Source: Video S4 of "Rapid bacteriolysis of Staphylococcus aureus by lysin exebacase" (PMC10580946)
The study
The authors expose several S. aureus strains to exebacase, a recombinant peptidoglycan (cell wall) hydrolase in clinical development, and follow the cultures with viable counts, optical density, electron microscopy and video microscopy.

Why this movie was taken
It is one of the fluorescence movies used to look directly at bacteria during treatment. The strain is CFS-255 (NRS281), a vancomycin-resistant S. aureus. Exponential-phase cells were stained with DAPI (blue, labels DNA) before treatment, then treated with exebacase at 1 µg/mL (2 × MIC) in phosphate buffer. Single panel, widefield fluorescence, 100× oil objective. The treatment lasted 10 min, condensed into about 19 s of video (the methods say 20 s). No clock or scale bar is visible in the first and last frames; the frame interval, pixel size and exact moment of exebacase addition are not stated. No untreated control is shown in this file.

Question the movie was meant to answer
Does the DAPI signal of the bacteria change during exposure to exebacase, and if so how, when and in which cells?

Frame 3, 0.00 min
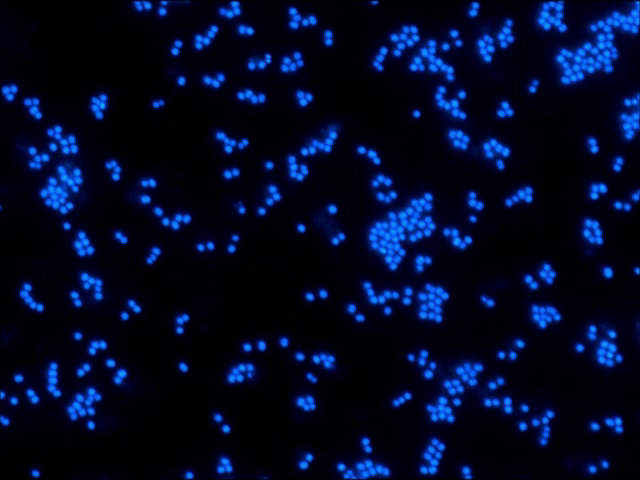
Each spot of DAPI is the DNA of a single *Staphylococcus aureus* coccus, a cell roughly 1 µm across whose chromosome is packed into a nucleoid. The cell is held together by a thick peptidoglycan wall, with glycan strands tied by peptide cross-bridges, which resists high internal turgor. Cocci divide in successive, differently oriented planes, and daughters often stay attached, which explains the pairs, tetrads and irregular clusters here.

Exebacase attacks that wall from outside. From other work, it binds the wall and its CHAP domain cuts peptide bonds there, so turgor can burst the weakened cell. Vancomycin resistance usually comes from altered stem-peptide ends that bind the drug poorly, so it would not be expected to block this cutting. DAPI labels DNA, not wall, so it reports damage only indirectly, if DNA spreads, escapes or degrades. Bleaching could also dim it, and there is no untreated control.

For now the population looks largely intact: nearly every coccus, single or clustered, retains compact, bright DAPI signal of fairly similar strength. A few faint hazes beside some groups may be DNA from already broken cells or out-of-focus material. Whether enzyme is already present cannot be told, but widespread DNA loss has not begun.

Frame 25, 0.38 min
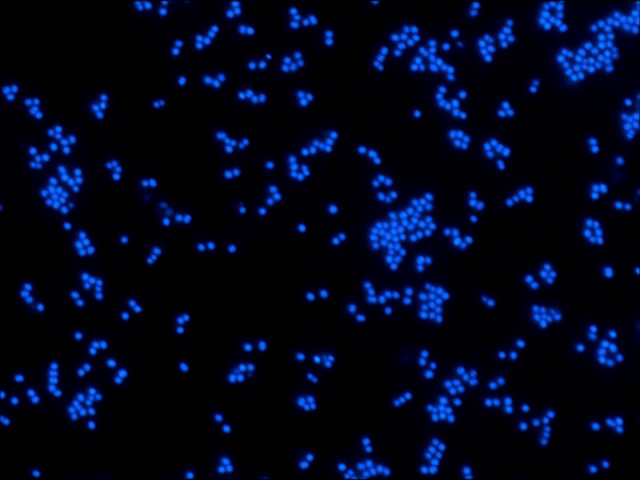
Individual cocci are now lysing one at a time, while most of the population keeps its compact nucleoids. In a small chain on the left, one coccus dims to a faint remnant by 0.07 min. A neighbour in the chain is gone by about 0.25 min, with a diffuse DAPI cloud beside it. A third, elongated coccus is replaced at 0.38 min by two faint, displaced patches, perhaps the separating chromosomes of a dividing cell. One member of a nearby pair also gives way to a brief haze, while its sister stays bright.

Such step-like loss fits a wall that is cut until one spot fails, when turgor probably expels the cytoplasm and DNA, which then disperses. Bleaching would instead dim neighbours together. All nuclei-bearing cells do dim together, but only by about a tenth so far, so bleaching may add a slow decline without explaining the losses. Cocci that vanish without haze might instead have detached. Sisters presumably differ in wall thickness or septal stage, hence in time to rupture.

The hazes seen at the start have largely dispersed, so they were more likely released DNA than out-of-focus cells; lysis was probably already under way.

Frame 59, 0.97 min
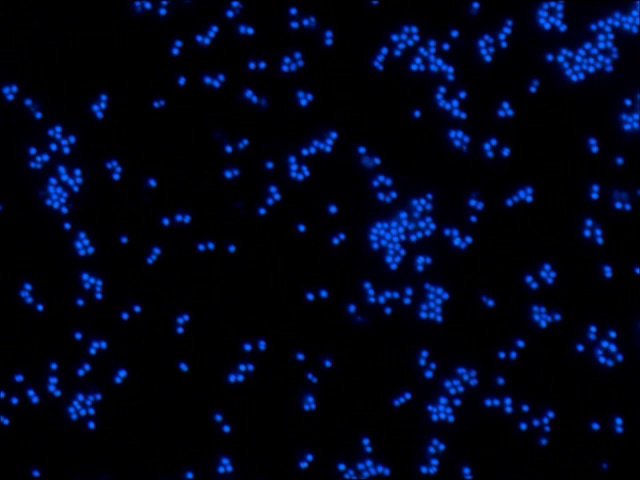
Lysis continues coccus by coccus, now at scattered sites across the field, while most cells keep compact nucleoids. In one group in the upper right, a coccus gives way to a diffuse DAPI patch between its neighbours at 0.49 min. The patch thins and drifts by 0.57 min, leaving a gap by 0.68 min. Loss also occurs inside the large central cluster, so crowding does not fully shield cells from the enzyme. At 0.97 min a short chain just above that cluster holds a fresh diffuse patch beside still-bright cells.

The patches are wider and dimmer than a nucleoid, and usually fade within about 0.1 to 0.2 min. This fits DNA unpacking as a cut wall fails, probably driven by turgor without osmotic support from the buffer. DNA then probably spreads or drifts out of focus; breakdown is not shown. Bright neighbours argue against bleaching, and the repeated haze favours lysis over detachment for many losses, though not all.

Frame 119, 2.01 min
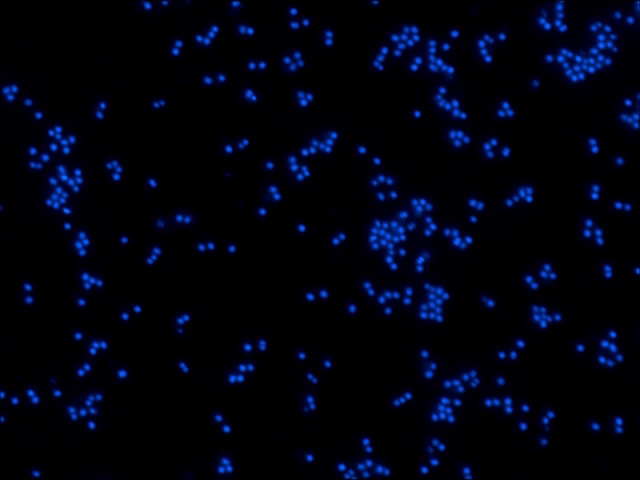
Lysis is continuing steadily and is now thinning the dense clusters, although most cocci keep compact nucleoids. In the right arm of the large central cluster, several neighbouring cells blur into a shared DAPI haze at 1.32 min. The haze fades, leaving a gap that separates a few bright survivors from the main mass by 2.01 min. The upper-right cluster also opens up. These local bursts could mean that touching cells share a similar wall state, or that one rupture disturbs its neighbours; the frames cannot separate these.

Contact is not required, however. A lone coccus left of the central cluster stays bright to 1.67 min and has lost its nucleoid by about 1.77 min. In a pair further left, one member is lost at about 1.03 min, while the other stays compact to about 1.5 min, then fades over some 20 seconds. Long intact phases ending in an abrupt or a drawn-out loss fit hidden wall cutting up to a failure threshold, reached at different times even in sisters. The drawn-out fade would then reflect a smaller breach.

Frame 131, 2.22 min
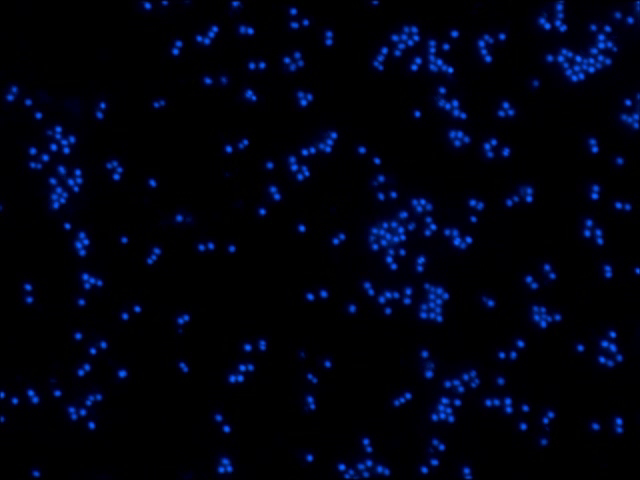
Lysis continues one coccus at a time, and the DNA can leave within seconds of a cell failing. In the left-hand cluster, an inner coccus and another at the lower edge turn hazy at 2.08 min. Both have lost their compact nucleoids by 2.12 min, leaving only a faint veil nearby. To the right, one member of a pair goes from compact at 2.08 min to diffuse at 2.12 min and is a faint remnant by 2.22 min, while its partner stays bright. The uppermost triplet blurs at 2.12 min and is down to two cells by 2.19 min.

Several of these hazes spread or shift rightward while intact cocci stay put, so slight fluid flow probably carries freed DNA past surface-held cells. Some clouds clear faster than the 0.1 to 0.2 min noted earlier; clearance probably depends on how completely the wall opens and whether neighbours or wall remnants trap the DNA. Fresh haze inside the central cluster and dimming of an isolated coccus below it show that failure remains scattered, though most cells are still intact.

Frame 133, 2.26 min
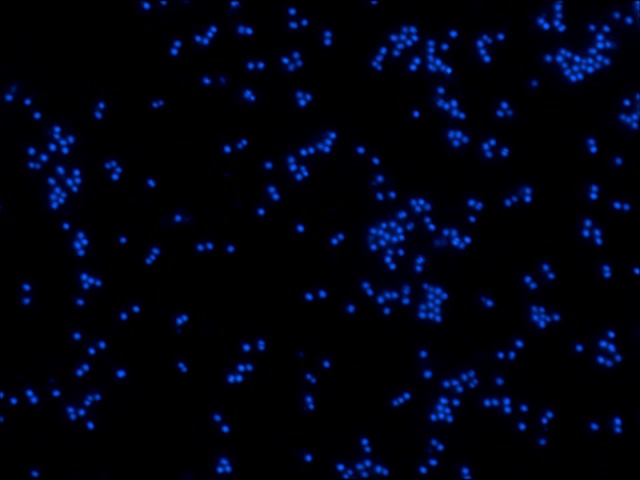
Exebacase-treated cocci keep failing singly, and one new exposure here shows how far released DNA can travel. Fresh images arrive only about every 3.5 seconds, so 2.24 and 2.26 min show the same moment. In the pair at the far upper left, both nucleoids are visible at 2.22 min; by 2.24 min one is only a faint patch, while its sister stays bright. Beside a bright coccus in the lower right, a cell already hazy at 2.22 min has cleared by 2.24 min.

At the right edge of the central cluster, a coccus that was bright at 2.22 min has lost its nucleoid completely by 2.24 min. In the same exposure a two-lobed DAPI cloud appears one to two cell widths to its right, next to a five-cell group whose members all keep their brightness. The cloud most likely holds the DNA of the lost coccus. It may have been ejected through a local wall breach, carried by the rightward flow suggested by earlier hazes, or both. The two lobes could be separating chromosomes of a dividing cell, though a single cloud tearing apart would look similar.

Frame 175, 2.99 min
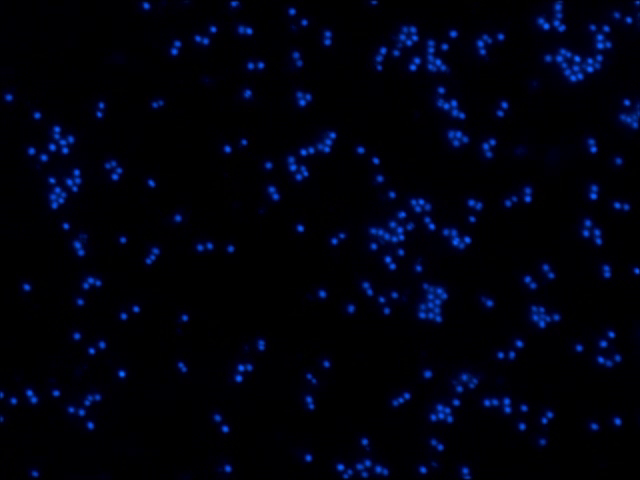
Lysis keeps spreading cell by cell, and more clusters are opening, yet most remaining cocci hold compact nucleoids. Below the central cluster, the upper coccus of a pair spreads its DNA by 2.38 min and is nearly cleared by 2.74 min, while its sister remains. In a pair beside the rectangular block, one cell is hazy at 2.38 min but its partner keeps its nucleoid until about 2.7 min. A small group at the lower edge instead drops to one coccus by 2.62 min, after a haze at 2.50 min. Sisters can therefore fail seconds or tens of seconds apart, probably reflecting how much intact wall each still has.

The rectangular block keeps nearly all its cells, while the central cluster is down to fewer than half of those it had at 0.00 min. Limited enzyme access or a shared wall state could explain this, or chance in a group of about a dozen cells; crowding alone does not.

Right of the central cluster, the cloud cleared within one exposure, by 2.29 min, and all five cocci beside it remain compact. This fits DNA that came from the lost neighbour and was swept on, rather than from any cell in the group.

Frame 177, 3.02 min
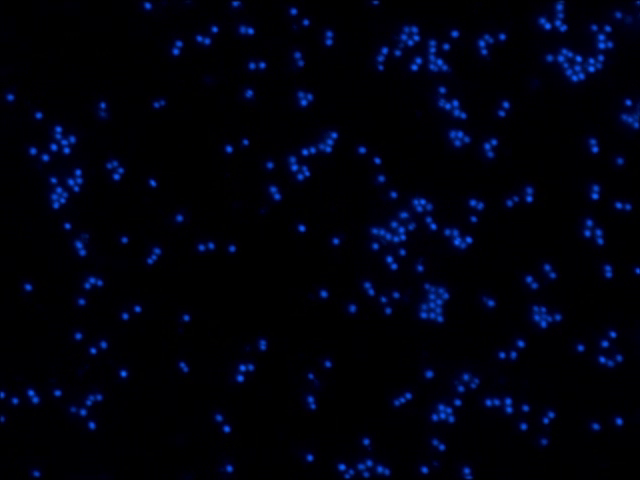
Several more cocci lose their DNA in the single new exposure that separates these frames, about 3.5 seconds after the last one. Each fails without taking its sister along, so wall failure is still a single-cell event. In a pair at the upper left, the lower nucleoid becomes a faint patch by 3.00 min, while its partner stays compact. A coccus near the upper-right corner likewise becomes a broad haze. The left-hand cell of a small group at the lower left dims, and the lower member of a pair below the central cluster, already dimming, spreads to a faint veil.

A different kind of loss occurs in the pair just left of the central cluster: the smaller cell is gone by 3.00 min with no haze, and its sister has not moved. It may have detached, perhaps because exebacase cut the wall material joining the two. Alternatively, it burst and its DNA dispersed in the few seconds between exposures. DAPI alone cannot decide. The rectangular block remains unchanged.

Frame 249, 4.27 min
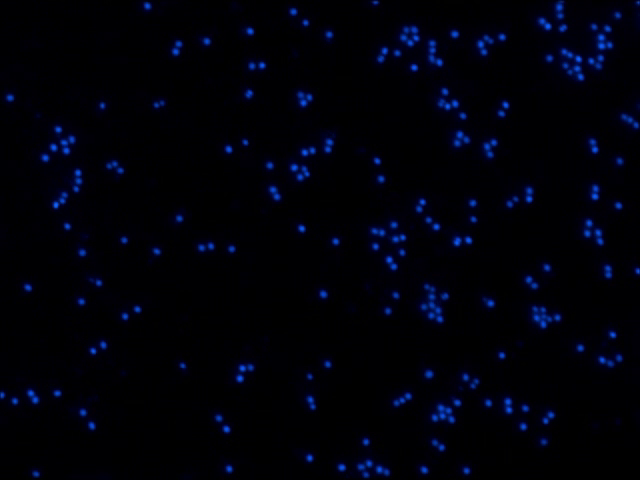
Lysis has now thinned the whole population to less than half its starting number, and survivors increasingly stand alone or in small groups. The central cluster has lost many of its cells, the upper-right cluster has opened up, and the five-cell group beside the central cluster is down to two or three. The rectangular block, unchanged at 3.02 min, has also lost several cocci, so its walls were slower to fail rather than protected, which weakens my suggestion of limited enzyme access.

A lone coccus just above the block is compact at 3.02 min, a broad haze at 3.23 min and gone by 3.44 min. Another to the left turns hazy by 3.23 min but clears only by about 3.85 min, so DNA escape varies, perhaps with breach size. The pair left of the block is replaced by haze at 3.65 min; sisters can thus fail close together.

The remaining nucleoids stay compact but now look roughly a third dimmer than at 0.00 min. Such a slow decline, shared by cells across the field, is what bleaching would give. It contrasts with the abrupt single losses, which still point to rupture.

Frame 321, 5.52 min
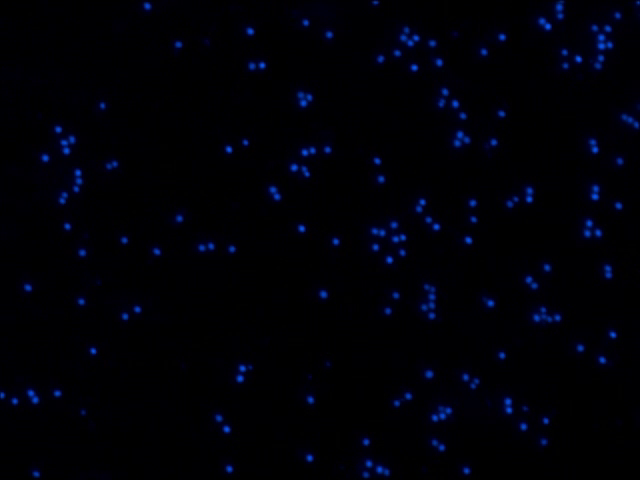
Exebacase-treated cocci continue to lyse one by one, and about a quarter of those present at 4.27 min have lost their DNA. In a triplet in the upper right, the lowest cell blurs by 4.90 min and a second by 5.52 min, leaving one bright sister. The pair just above it loses its upper member by 4.48 min, yet its partner stays compact for another minute, so a shared division history does not set a shared time of rupture.

One coccus right of the central cluster has a two-lobed nucleoid, probably a dividing cell or unresolved sisters. Both lobes dim together by 4.69 min and are gone by 5.10 min. Elsewhere, a few cells shrink to small, faint spots at 5.52 min, perhaps DNA still held in wall remnants.

The upper-right cluster loses much of its lower-left arm, but the survivors hardly move, so ruptures do not visibly push neighbours away. Their nucleoids remain compact and dim only slowly, by about a tenth over this minute and a quarter and in step with cells elsewhere. That suggests walls still above the failure threshold, with bleaching as the likely cause of the dimming; it does not prove viability.

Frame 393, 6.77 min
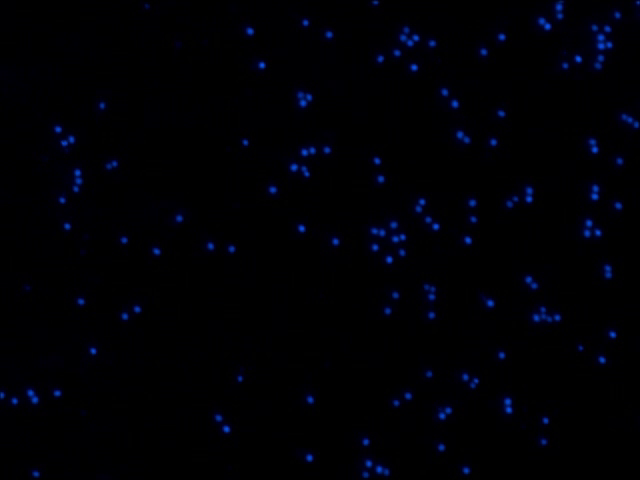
Lysis continues coccus by coccus, but more slowly and unevenly. About a sixth of the remaining cells lose their DNA, against a quarter in the previous interval of equal length. Many losses are in the left half, while cells along the right edge and all eight survivors in the central cluster keep compact nucleoids. Chance, a local difference in enzyme exposure, or tougher walls among the remaining cells could explain the unevenness; the last of these, or falling enzyme activity, could also explain the slowing. DAPI cannot separate them.

Loss remains abrupt and independent. In a pair at mid-left, one coccus is compact at 5.94 min, faint at 6.15 min and gone by 6.35 min, while its partner stays bright. In a pair further down, the upper cell collapses by 6.35 min. Its sister stays bright until after 6.56 min, even brightening slightly, then shrinks to a dim point by 6.77 min. The brief rise might mean that the nucleoid compacts just before the wall gives way.

Such points look like a late stage of lysis: several seen at 5.52 min have vanished, and new ones replace bright cocci. They probably hold residual DNA in a breached wall that then escapes or degrades, so my suggested wall remnants retain it only briefly.

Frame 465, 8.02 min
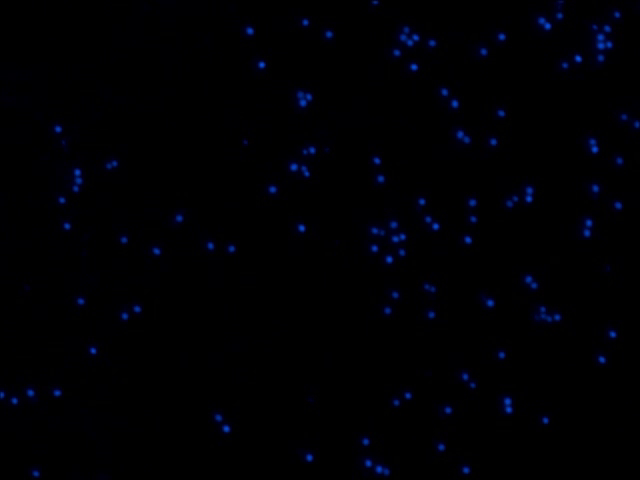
Lysis continues at a similar pace, with about a sixth of the remaining cocci losing their DNA, but it has now reached the right edge. There, one cell of a triplet is lost by 6.98 min and a pair collapses between 7.40 and 7.81 min. Many lone cells at mid-left persist instead. This shift weakens a lasting difference in enzyme exposure across the field and fits walls that reach the breaking point at different times. The first of the central cluster's eight survivors also shrinks to a dim point by 8.02 min, so those walls were probably slower to fail, not resistant.

Small points present at 6.77 min near the lower right and lower left vanish by 7.19 min, supporting a brief late stage of lysis. However, a faint DAPI tail beside one bright coccus persists throughout. It was a clear sister nucleoid at 0.00 min that had faded to less than half by about 2 min, so it is perhaps DNA held in a leaking sister's wall, and retention is not always brief as I suggested.

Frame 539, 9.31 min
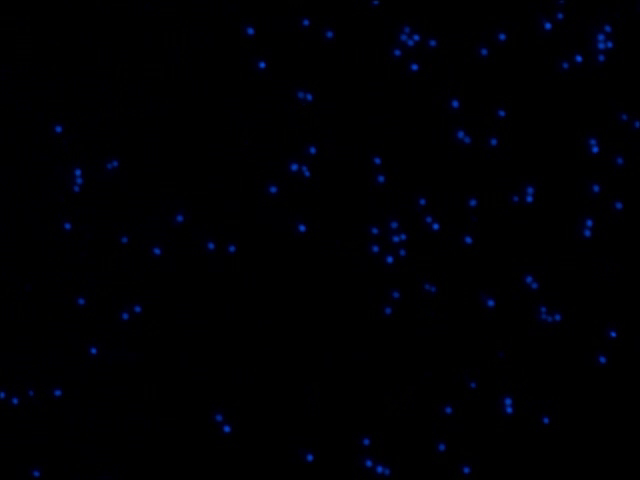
Lysis continues at scattered sites and at much the same pace: about a seventh of the remaining cocci lose their DNA, against a sixth in each of the last two intervals. With fewer than twenty losses, that difference is within chance, so no further slowing is established. The central cluster loses only the cell already reduced to a dim point; its seven sisters are unchanged.

Two courses of failure now stand out. In a pair right of center, the upper coccus is bright at 8.45 min, a haze at 8.66 min and nearly gone by 8.87 min. Below it, a coccus instead brightens slightly, shrinks from about 8.5 min and fades without a wide cloud by 9.10 min. The first probably opens broadly, while the second may leak through a smaller breach.

A faint pair below the central cluster persists throughout, so, contrary to my earlier reading, not every small, dim nucleoid marks imminent clearance. About 110 cocci keep DNA, which does not establish viability.

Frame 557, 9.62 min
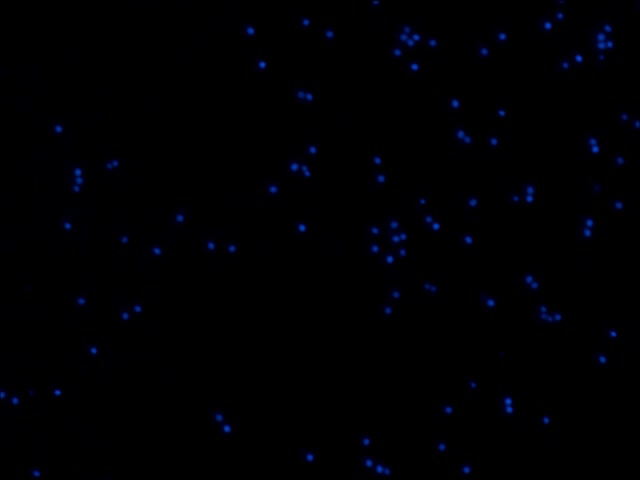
Exebacase is still lysing cocci one at a time, and about three of the hundred or so remaining cells fail in this third of a minute. That roughly matches the pace of the previous interval, so lysis has not clearly slowed, though the numbers are too small to be sure.

A lone coccus near the right edge is compact at 9.36 min and reduced to a faint veil by 9.41 min, consistent with abrupt wall failure. The veil then stays in place to 9.62 min, so a fast opening need not release all the DNA; wall remnants probably hold some back. By contrast, a coccus just above and to the right of the central cluster narrows a little from about 9.4 min while keeping most of its DAPI, then loses about a third near 9.57 min and is a small point at 9.62 min. This fits a slower leak that ends in a larger opening. The lowest cell of the upper-right cluster stays compact to about 9.51 min, then drops within one exposure and dwindles to a point, so shrinkage is not always slow.

The central cluster's seven cells and the faint pair below them are unchanged.

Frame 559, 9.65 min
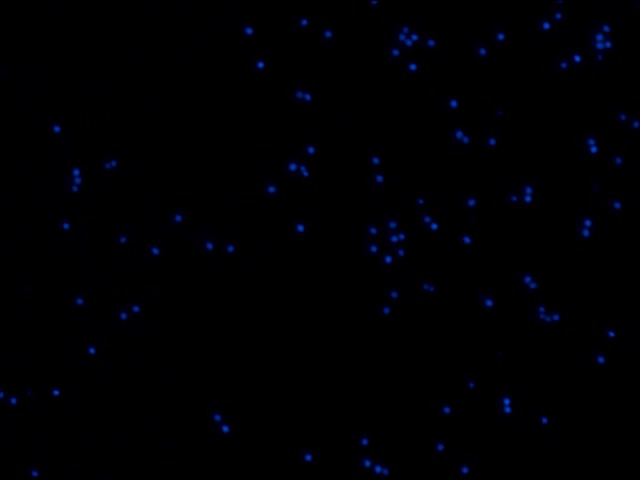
Exebacase claims one more coccus between these frames, and most of its DNA leaves at once. A lone coccus in the upper right is compact and undiminished at 9.62 min but only a faint speck at 9.64 min; 9.65 min shows the same exposure. No distinct haze appears in between, so most of the DNA was probably expelled and diluted in the few seconds between exposures, with a little held in wall remnants. A detached cell would have left no speck, and bleaching or a focus shift would also have dimmed its neighbours, which are unchanged.

This bears on the haze-free loss at 3.02 min: a burst can clear faster than the exposures sample, so lack of haze is weak evidence for detachment.

The faint veil near the right edge falls to about half at this step, while the shrunken point in the upper-right cluster persists, so other damaged cells are still releasing their DNA at different rates. The other cocci, including the central seven, visibly keep their nucleoids.

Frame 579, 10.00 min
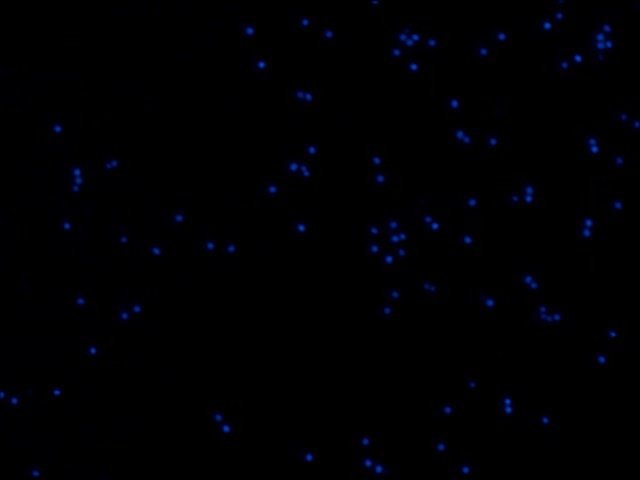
Exebacase is still lysing cocci singly at the ten-minute mark, with at least two more nucleoids lost in this third of a minute, roughly the recent pace. The end cell of the chain at the bottom edge holds its DNA until about 9.9 min and has lost most of it by 9.93 min. It remains only a faint haze at 10.00 min beside two unchanged sisters, as expected if its wall gave way abruptly. The already dimmer top cell of the upper-middle cluster also fades to a trace.

Cells that had failed earlier now finish losing their DNA. The shrunken point beside the central cluster holds to about 9.7 min, then drops to a trace by 9.83 min, and both the veil near the right edge and the speck left at 9.65 min fade almost completely. Retention in wall remnants thus mostly delays release, by seconds to tens of seconds; escape, degradation or bleaching could finish it.

The central seven and the faint pair below them persist. Their walls have probably not yet reached the breaking point, but retained DNA does not show that they are alive.

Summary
Exebacase is known to cut the staphylococcal peptidoglycan wall that holds in turgor, probably at the link between stem peptide and cross-bridge (PMC5352010, under its earlier name PlySs2). DAPI reports the result indirectly: an intact coccus keeps a compact nucleoid, while a ruptured one spills its DNA. At 0.00 min about 520 to 540 nucleoids were visible, with faint hazes suggesting that lysis had begun. Cells then failed one at a time, in pairs, chains, clusters and alone. The nucleoid itself usually collapsed within about 4 seconds, roughly one exposure, and nearly always within 12 seconds, while haze or residue lasted seconds to tens of seconds. Hazes tended to drift one way, so weak flow probably carried DNA off. About a quarter of cells had been lost by 2.22 min and more than half by 4.27 min. A dense rectangular block lagged, then lost most of its cells by 8.02 min. Loss per remaining cell slowed from about 5.5 min, and about 100 cells kept DNA at 10.00 min. Turgor probably drove the bursts once hidden wall damage reached a threshold. Separately, the nucleoids that lasted to the end dimmed steadily from the first minute, to under half their starting display brightness. This shared decline fits bleaching.

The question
Yes, the DAPI signal changes in two ways. It is lost abruptly from individual cocci throughout the 10 minutes, leaving about a fifth of the starting nucleoids, and it fades slowly in all the others. Crowding made little difference: 17 to 21% kept their DNA whether a coccus had no close neighbours or many. Frames at 0.00, 2.22, 4.27, 8.02 and 10.00 min show the decline; those at 2.22 to 2.24 and 9.62 to 9.64 min show single losses between successive exposures. The movie answers how, when and in which cells clearly, but the cause only partly. Step-like loss beside bright sisters argues against bleaching and favours lysis. In the companion phase-contrast movie of this strain and dose, some cocci bulge on one side and turn pale but stay in place, which also fits local wall failure rather than detachment. Without an untreated control or a known addition time, exebacase's role is inferred, and retained DNA does not prove survival.

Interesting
1. Sister cocci often failed seconds to minutes apart (the pair and triplet at 4.48 to 5.52 min). In isolated pairs that lost both members, the typical gap was about 1.5 min, not clearly shorter than for cells paired at random, though there were only 17. Septal stage or wall thickness may set the time to rupture. The asynchrony is clear; its cause is a guess. Test: label new wall with a fluorescent D-amino acid before treatment and relate the pattern to lysis time.

2. Loss per remaining cell was about a fifth per minute from 1 to 5.5 min, then about an eighth or less per minute. This could mean a tougher subpopulation or declining enzyme activity. I am fairly confident in this slowing, but not in any further drop after 8 min, where losses are few. Test: add fresh enzyme at 10 min, follow survivors with a membrane-integrity dye, and check regrowth.

3. Some cells released DNA as a broad haze, others shrank to a point or left a lingering speck (8.45 to 9.83 min). About a quarter of failing nucleoids also brightened in the last 10 seconds, which the survivors never did; neighbouring haze may add to this in clusters, but isolated cells do it too. Breach size, trapped DNA or brief compaction before rupture could explain these courses. The courses are visible; the mechanism is uncertain. Test: faster imaging with a wall label, with DNase added to the buffer, then electron microscopy of the same cells.

